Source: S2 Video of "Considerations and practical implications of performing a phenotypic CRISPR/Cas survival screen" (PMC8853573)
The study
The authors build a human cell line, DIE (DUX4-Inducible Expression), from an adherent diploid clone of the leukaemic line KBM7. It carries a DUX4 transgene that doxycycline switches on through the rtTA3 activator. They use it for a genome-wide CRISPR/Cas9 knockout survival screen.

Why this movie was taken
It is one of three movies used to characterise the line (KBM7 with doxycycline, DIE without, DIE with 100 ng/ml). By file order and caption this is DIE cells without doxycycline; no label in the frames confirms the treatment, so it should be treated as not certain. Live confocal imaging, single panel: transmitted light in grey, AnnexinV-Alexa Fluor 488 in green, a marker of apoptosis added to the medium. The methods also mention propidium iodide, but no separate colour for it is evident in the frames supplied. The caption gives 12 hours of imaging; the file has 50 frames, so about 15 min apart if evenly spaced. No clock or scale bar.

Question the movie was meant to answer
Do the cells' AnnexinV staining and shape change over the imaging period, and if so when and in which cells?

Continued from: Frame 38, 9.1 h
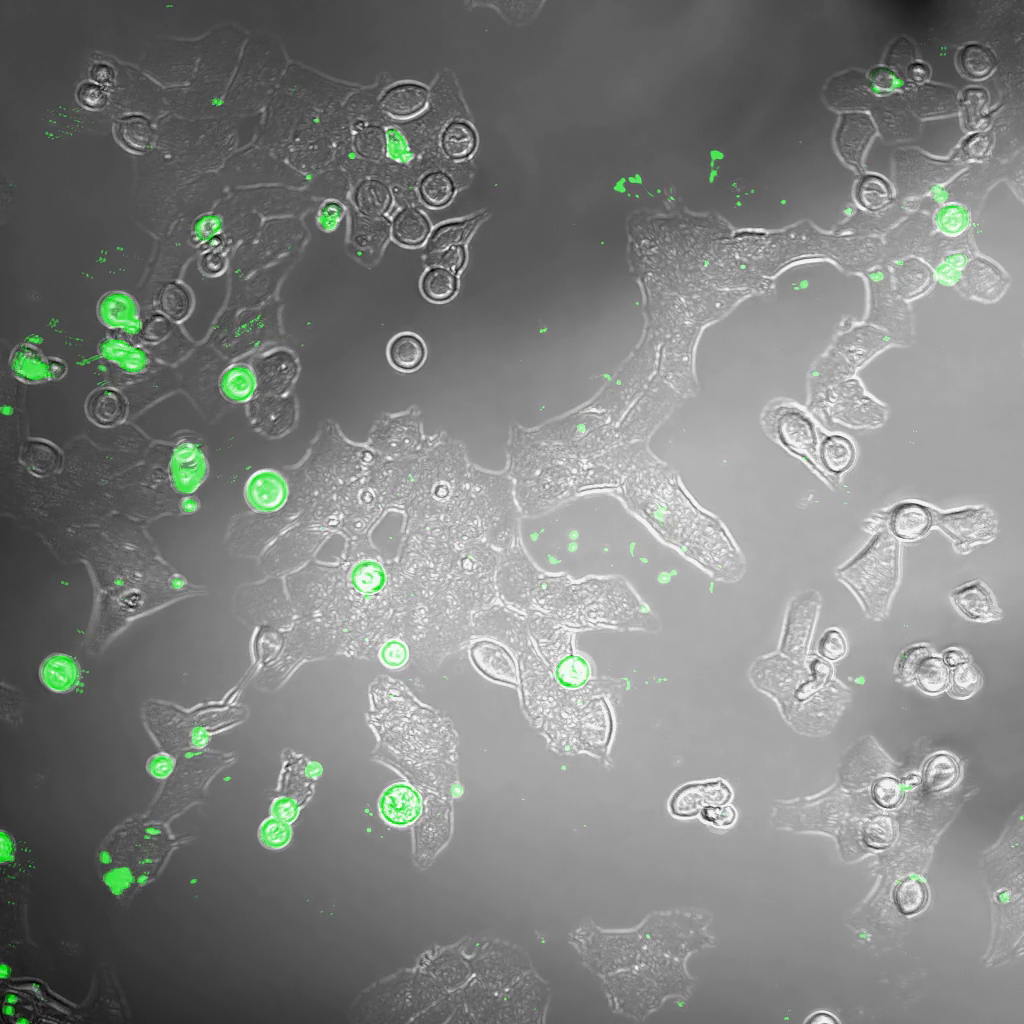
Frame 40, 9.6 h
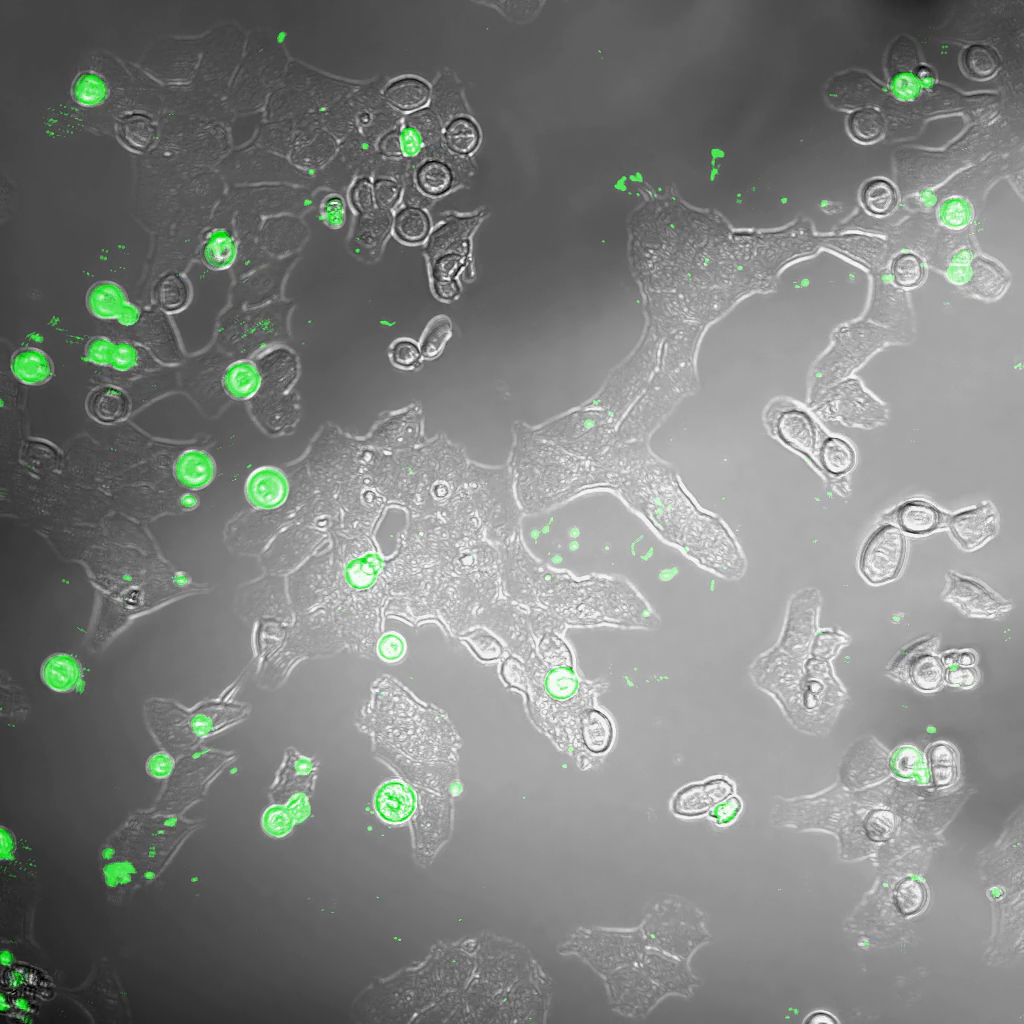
Death now completes in several cells left undecided. The flat cell at the upper-left tip that had contracted into blebs is heavily AnnexinV-positive by 9.3 h and a single sphere by 9.6 h, so blebbing to staining took no more than about half an hour. The fragmenting cell at that island's lower edge follows, its lobes giving way to one stained sphere. In the isolated cluster right of the lower island, only the blebbed lobe stains; its smooth neighbours exclude AnnexinV. A lower-right cell is slower: it had contracted into lobes at about 8 h, its small side lobe binds AnnexinV at 9.1 h and its main body by 9.3 h, more than an hour after its shape changed. Cells in the lower-left corner contract into blebs at 9.3 h and begin to stain.

Older corpses at left draw in lobes and become spheres, but one mid-island sphere gains a side bulge, perhaps a weakened membrane ballooning.

Division continues alongside: a sphere in the upper-left island is a septated doublet by 9.3 h, and the lens-shaped cell below the central island pinches into two. Touching the dying lower-right cell, a lens-shaped neighbour that carried a probable metaphase plate for about six hours splits into a septated pair by 9.6 h, a long delay that still ends in cleavage. The free-floating sphere becomes an unequal, unstained pair, perhaps asymmetric division or a large bleb. More right-hand cells round up.

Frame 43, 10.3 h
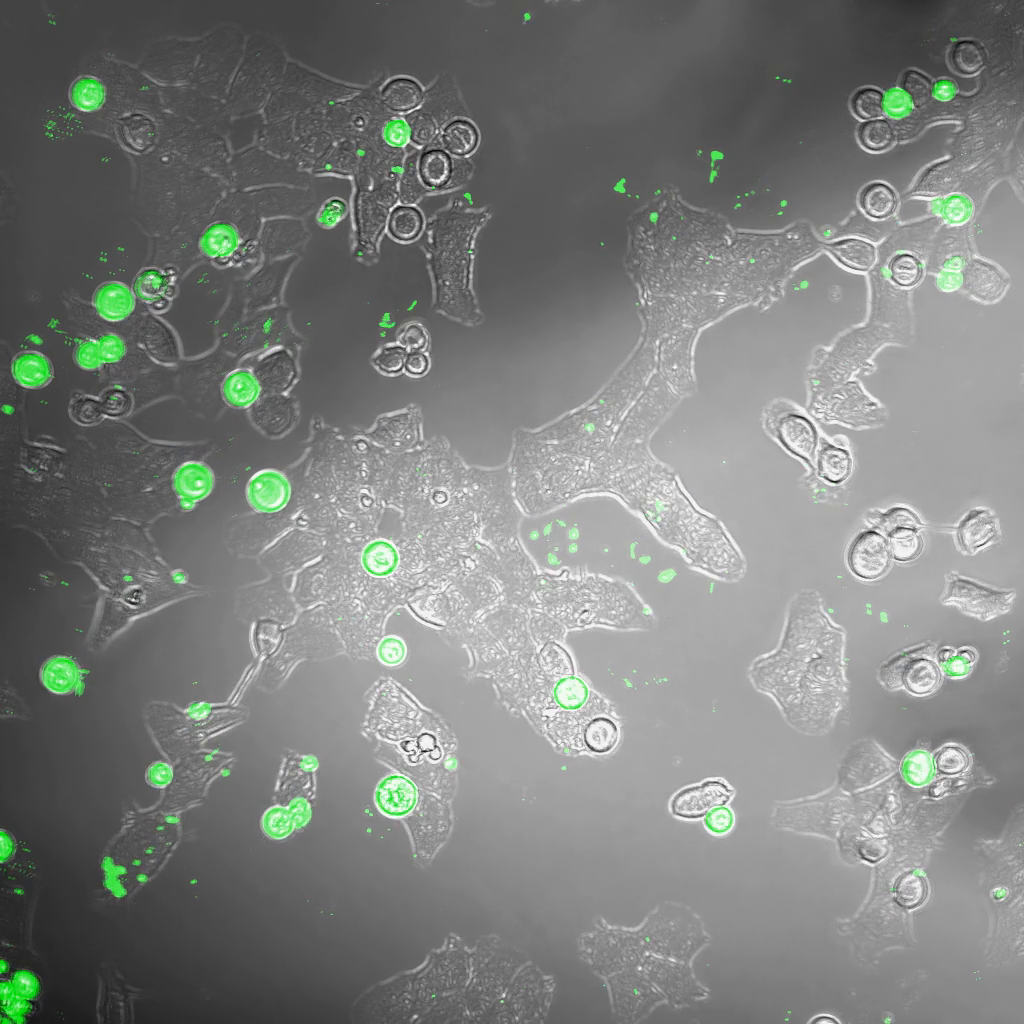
Rounded cells reach opposite ends within one neighbourhood. In the left-hand island, one long-lived sphere elongates by 10.0 h and is a doublet by 10.3 h, probably cytokinesis. Another a few cells away blebs from 9.8 h and starts binding AnnexinV by 10.3 h, near the earlier half-hour delay. Contact with corpses does not decide the outcome.

The septated doublet in the upper-left island and the pair below the central island both flatten, as daughters re-adhering would. A small rounded cell in the lower-right island splits at 10.0 h and flattens too, but the septated pair above it blebs from 9.8 h, so cleavage does not ensure recovery. The lobed cell at the upper-left island's right edge re-spreads, while a right-hand cell, lobed since 9.1 h after hours as a sphere, becomes positive by 10.0 h. In the lower-left corner, the cells that had blebbed are heavily stained by 9.8 h.

The free-floating pair is odder: its smaller part splits in two as the other stretches thin, then rounds, leaving three unstained bodies by 10.3 h. Tripolar division or violent blebbing could explain this.

Several lobed corpses merge into single AnnexinV-rimmed spheres, consistent with swelling. Below the central island, a spread cell draws in at 10.0 h and abruptly forms unstained blebs at 10.3 h; its fate is open.

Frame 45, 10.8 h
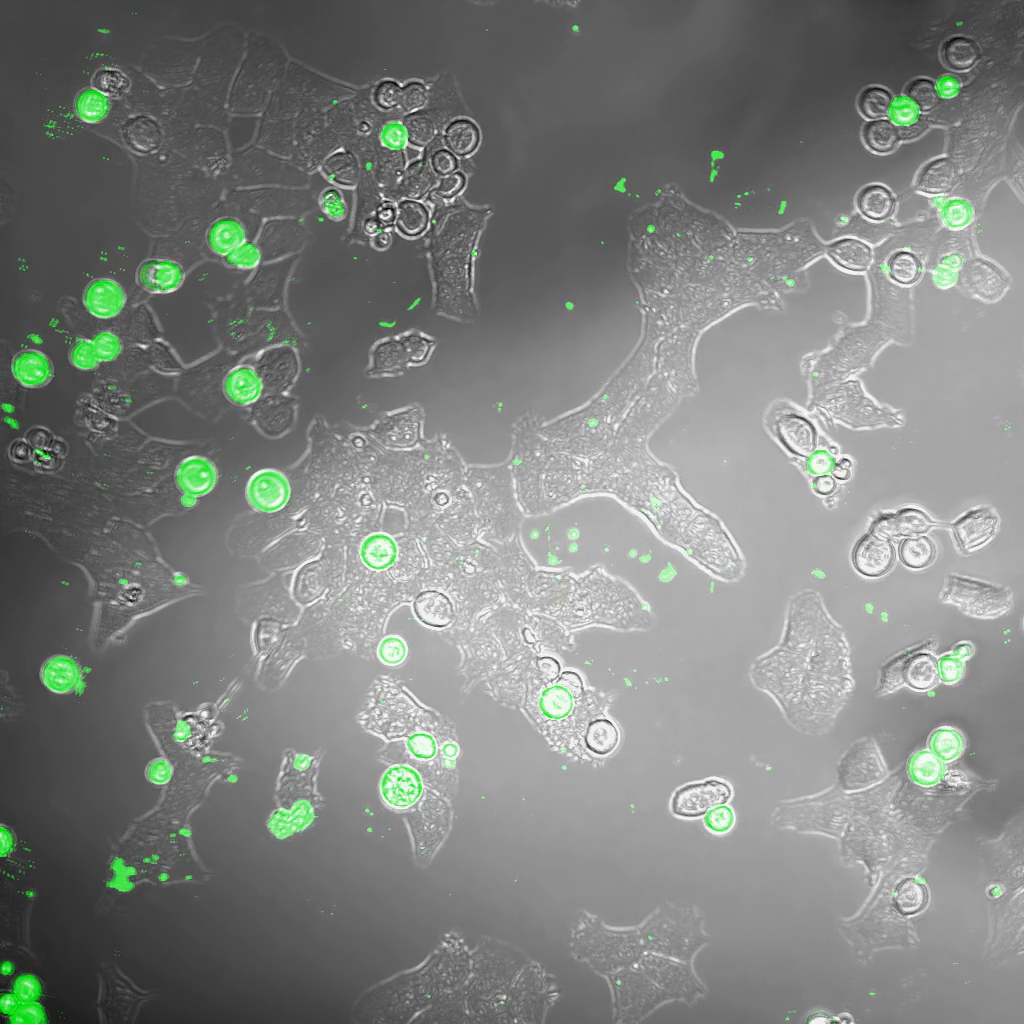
Several uninduced cells lose membrane asymmetry now, after delays of different length. The spread cell that blebbed below the central island at 10.3 h is AnnexinV-positive by 10.5 h and one compact body by 10.8 h. A sphere in the paired right-hand cells blebs at 10.3 h and starts staining by 10.5 h. This fast step fits abrupt caspase activation, though early membrane rupture could also stain cells. The lower-right cell that had split into a septated pair is slower: lobed since 9.8 h, it stains by 10.5 h, about an hour after cleavage. Death after an attempted division that followed a long mitotic delay would fit, because prolonged mitosis is known to run down the survival protein Mcl-1 (PMC4868679), but nothing here reports Mcl-1.

The left-hand doublet does not flatten smoothly. Its two bodies become irregular and blebbed at 10.5 to 10.8 h, still largely unstained, so its division may be failing.

Survivors continue alongside. The free-floating trio flattens into an unstained, apparently two-part group, so those cells are viable and violent blebbing now seems likelier than tripolar division. In the upper-left island, the sphere with a probable metaphase plate elongates by 10.5 h and is a pair by 10.8 h, while one above it becomes a doublet.

New, largely unstained blebbing appears elsewhere in both left-hand islands and where the strand from the central island retracts at lower left; these fates are open.

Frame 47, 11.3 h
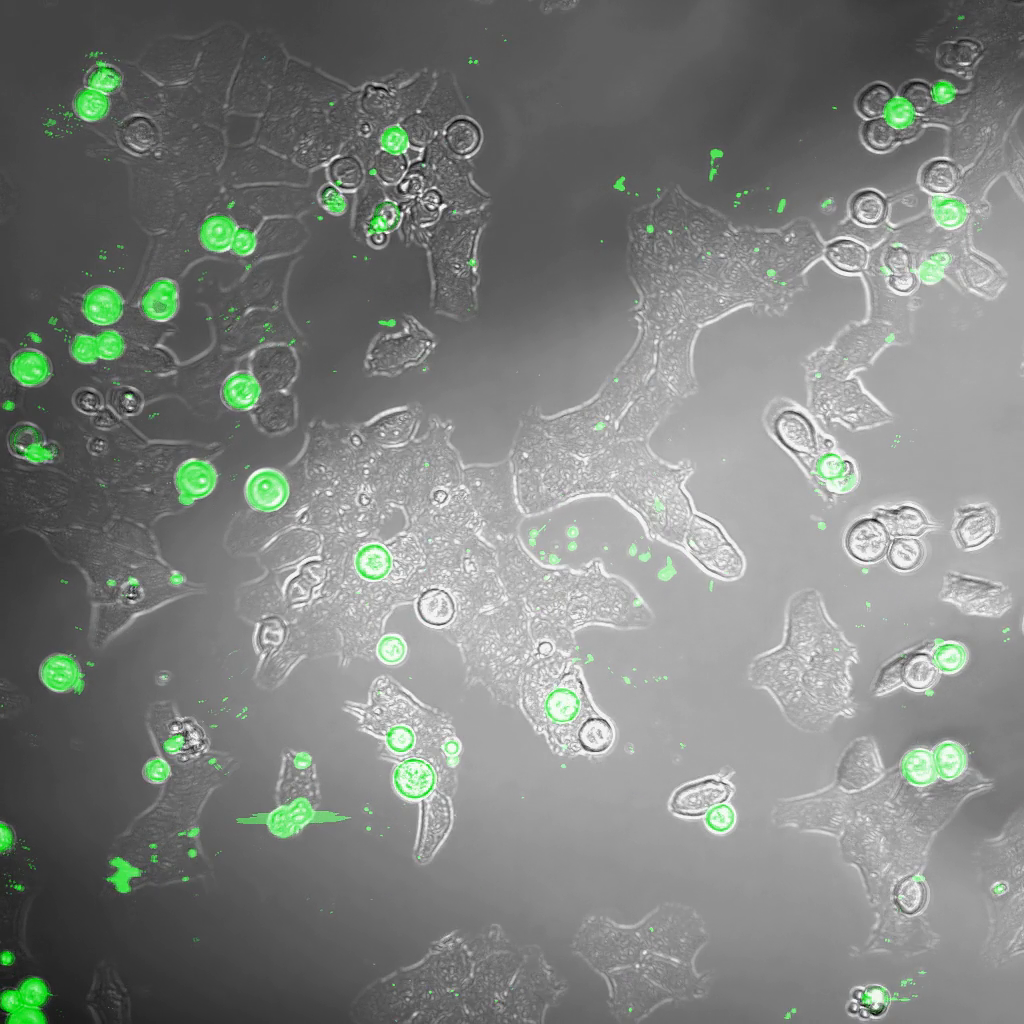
Cells whose blebbing I left open now mostly lose membrane asymmetry. At the upper-left tip, a cell that has blebbed since about 10.5 h is still unstained at 11.0 h and AnnexinV-positive by 11.3 h, so exposure itself is quick but follows well over half an hour of blebbing. The blebbed cell at that island's lower edge compacts first, then binds AnnexinV on part of its surface. In the far-left cluster, patchy signal broadens over two frames, so that cell is probably dying too. At the bottom edge on the right, a sphere that had been round since about 2.5 h blebs and binds AnnexinV by 11.0 h. The left-hand doublet that turned irregular instead resolves into several separate, largely unstained round bodies. They trace back to its two halves, so struggling daughters or their fragments are the likeliest reading. The blebbed cell at lower left has not clearly gained stain.

Division continues: a right-hand sphere with a probable metaphase plate at 11.0 h is a doublet by 11.3 h. The doublet at the top of the upper-left island flattens, and several spheres below it re-spread, as do the unstained bodies on the lower central tongue. The cell at the tip of the central island's right arm contracts into an unstained lens, so new rounding has not stopped.

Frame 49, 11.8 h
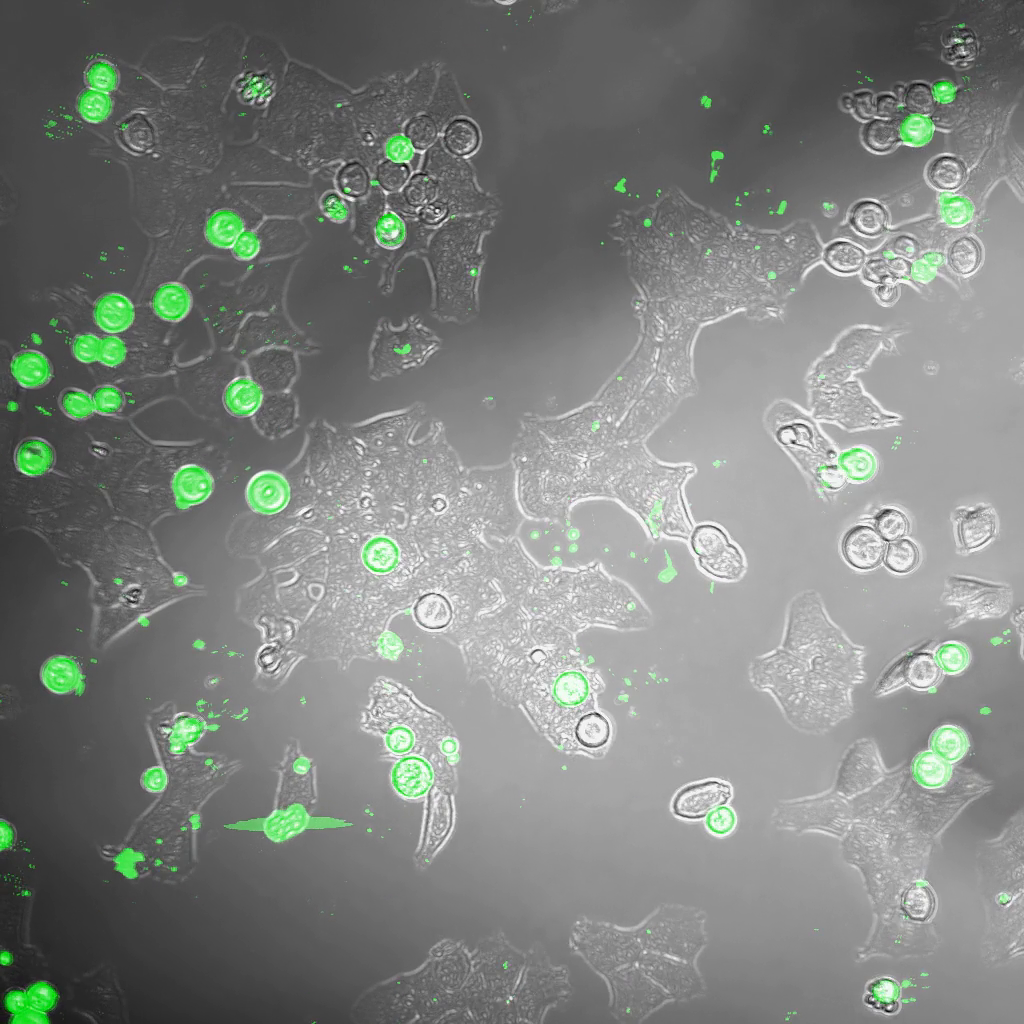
Uninduced cells with open fates mostly die now. At far left, the separate round bodies derived from the 10.3 h doublet bind AnnexinV by 11.5 h and are two joined, stained spheres by 11.8 h. Death of both daughters about an hour after cleavage is the likeliest reading. The patchily stained cell nearby becomes one fully positive sphere, as does the lobed corpse at the upper-left island's lower edge, while the lower-left blebbed cell stains heavily, about an hour after it began to bleb. A flat cell at the top of the upper-left island blebs by 11.5 h and starts staining by 11.8 h.

A rimmed corpse below the central island fades and crumples, perhaps a swollen cell finally collapsing.

The lens at the right arm's tip constricts into an unstained pair, probably dividing. The right-hand doublet becomes several unstained lobes, as blebbing daughters did in other islands. At the central island's lower-left edge, a cell with a probable metaphase plate becomes two blebbing, unstained bodies at 11.5 h, while a contracted cell just above it separates into a pair that re-flattens by 11.8 h.

Most spread cells remain AnnexinV-negative, so death is substantial but scattered; leaky DUX4 remains unproven.

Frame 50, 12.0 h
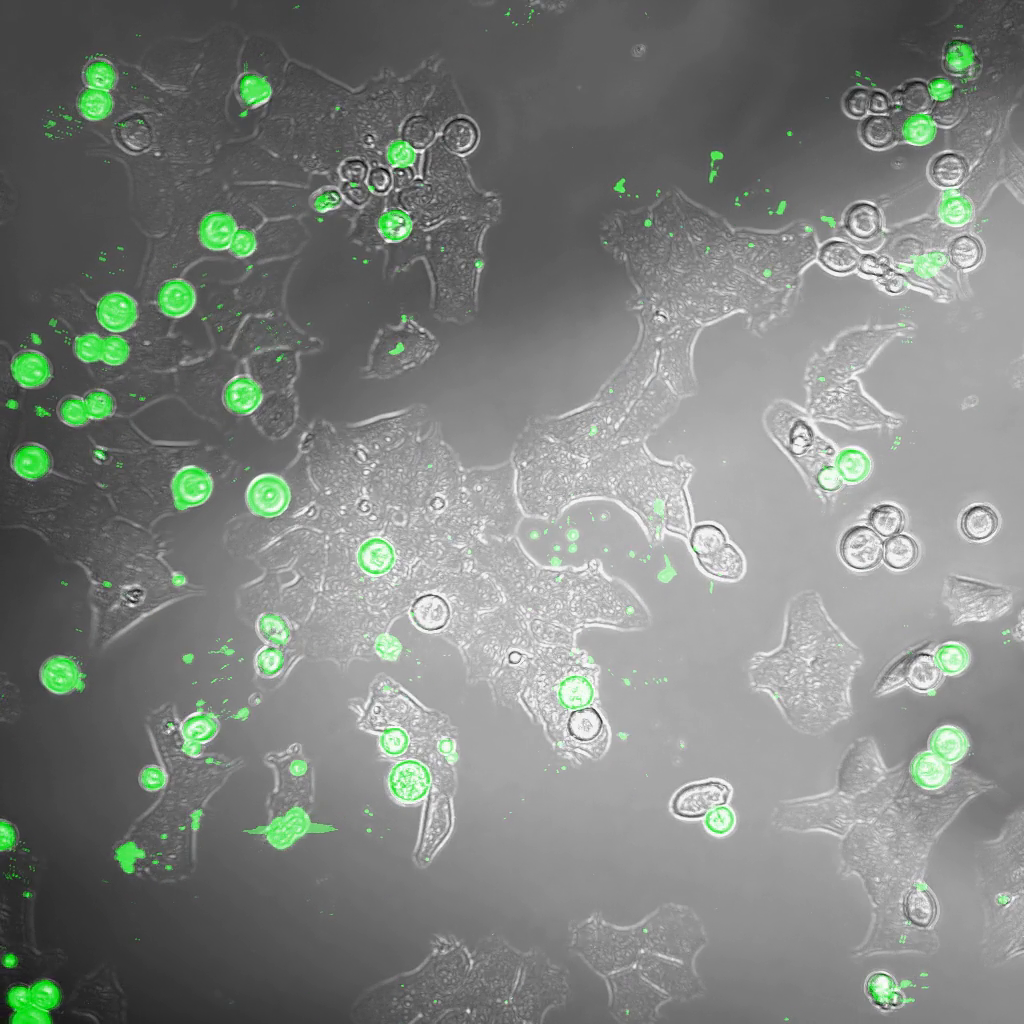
Several uninduced cells cross from blebbing to AnnexinV binding within this last 15 min. At the central island's lower-left edge, the two blebbing bodies that came from a cell with a probable metaphase plate become two positive, round bodies. Two dying daughters would fit best, although two lobes of one corpse cannot be excluded without a DNA marker. A blebbed upper-right cell turns positive, as does a small lobe beside the right-hand corpse. The blebbed cell at the top of the upper-left island and the lower-left corpse smooth into compact stained bodies, consistent with swelling after membrane failure.

Other cells stay undecided: a small spread cell at right contracts into an unstained sphere, and spheres in the upper-left island break into smaller unstained lobes. The right arm's pair persists. At the tip of the lower-right island, one cell has stayed rounded and unstained, apart from an adhering stained patch, since about the first hour.

Over 12 h, shape change usually precedes detectable AnnexinV binding, while rounding or blebbing alone does not doom a cell. Most spread cells remain negative, but background death is considerable. Imaging stress, failed mitosis and leaky DUX4 cannot be separated in this movie alone.

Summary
These adherent KBM7-derived cells carry doxycycline-inducible DUX4, and AnnexinV reports phosphatidylserine exposed by apoptotic scrambling or membrane rupture. At 0 h most cells were spread in joined islands and AnnexinV-negative, with about ten positive bodies already present. Over the first 5 h many cells rounded, often for hours, and few died. Rounded cells had different fates. Many divided: one split as early as 0.2 h, and several more from 3.9 h, with probable metaphase plates beforehand in several. Daughters often blebbed after cleavage, then either re-spread unstained or bound AnnexinV. Some flat cells contracted straight into blebs and died without long rounding. The usual order of death was contraction, blebbing, AnnexinV binding, then a smooth, AnnexinV-rimmed sphere, probably swollen by secondary necrosis. Blebbing preceded binding by about half an hour in many cells, but by anything from 15 min to over an hour. Stained area rose about 13-fold, with over four-fifths of the gain after 6.9 h, reaching roughly forty positive bodies by 12.0 h, some of them lobes of one cell. Most spread cells stayed negative, and probable divisions continued until late.

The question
Yes, both AnnexinV staining and shape change, but only in a minority of cells. Rounding builds up by 5.1 h. Staining rises clearly by 9.1 h and further by 10.8 and 12.0 h, chiefly in rounded or blebbed cells of the left-hand and right-hand islands. Most of the central sheet and the lower central islands remain spread and negative. The movie clearly answers when and where the changes occur. The companion movies give scale: by one count, about 40 stained bodies at the end here, against over 90 in DIE cells with doxycycline, where most of the field rounds and stains, and about 24 in doxycycline-treated KBM7. This supports the no-doxycycline reading, though the treatment is unlabelled and there is one field per condition. Death above the parental line would fit leaky DUX4, but imaging differences, field choice and failed mitosis could also explain it. AnnexinV without a distinguishable propidium iodide signal cannot separate apoptosis from rupture.

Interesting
1. Many cells stay round for hours before dividing, re-spreading or dying; one stayed round for over 8 h before dying, another for about 11 h without dying. Plates lasting hours point to mitotic delay in some, perhaps from light stress. At least one parental cell also stays round for nearly half its movie, so DUX4 is not required for this. Test with H2B-mCherry and a range of light doses, tracking each cell's fate.

2. Blebbing has two meanings. In the lower central island, two spheres cleaved at 3.9 and 4.9 h, blebbed and re-flattened unstained by 5.6 h, which fits vigorous cortical contraction in new daughters. Other apparent daughters blebbed and died, at left and lower right, about an hour after splitting. A long mitosis that lowers survival proteins such as Mcl-1 (PMC4868679) could decide this, but that is a guess. Test with a live caspase-3/7 reporter plus a DNA marker.

3. Death is uneven: it is dense in the left-hand island, while the lower central islands show no obvious stained corpses at 12.0 h, although one cell at the bottom edge to their right dies from 11.0 h. Clonal differences in transgene leakiness, cell-cycle state or local attachment could contribute, or chance. The pattern is clear in this field, but its cause is a guess. Test with replicate fields, lineage tracking and a DUX4-target reporter alongside parental KBM7.

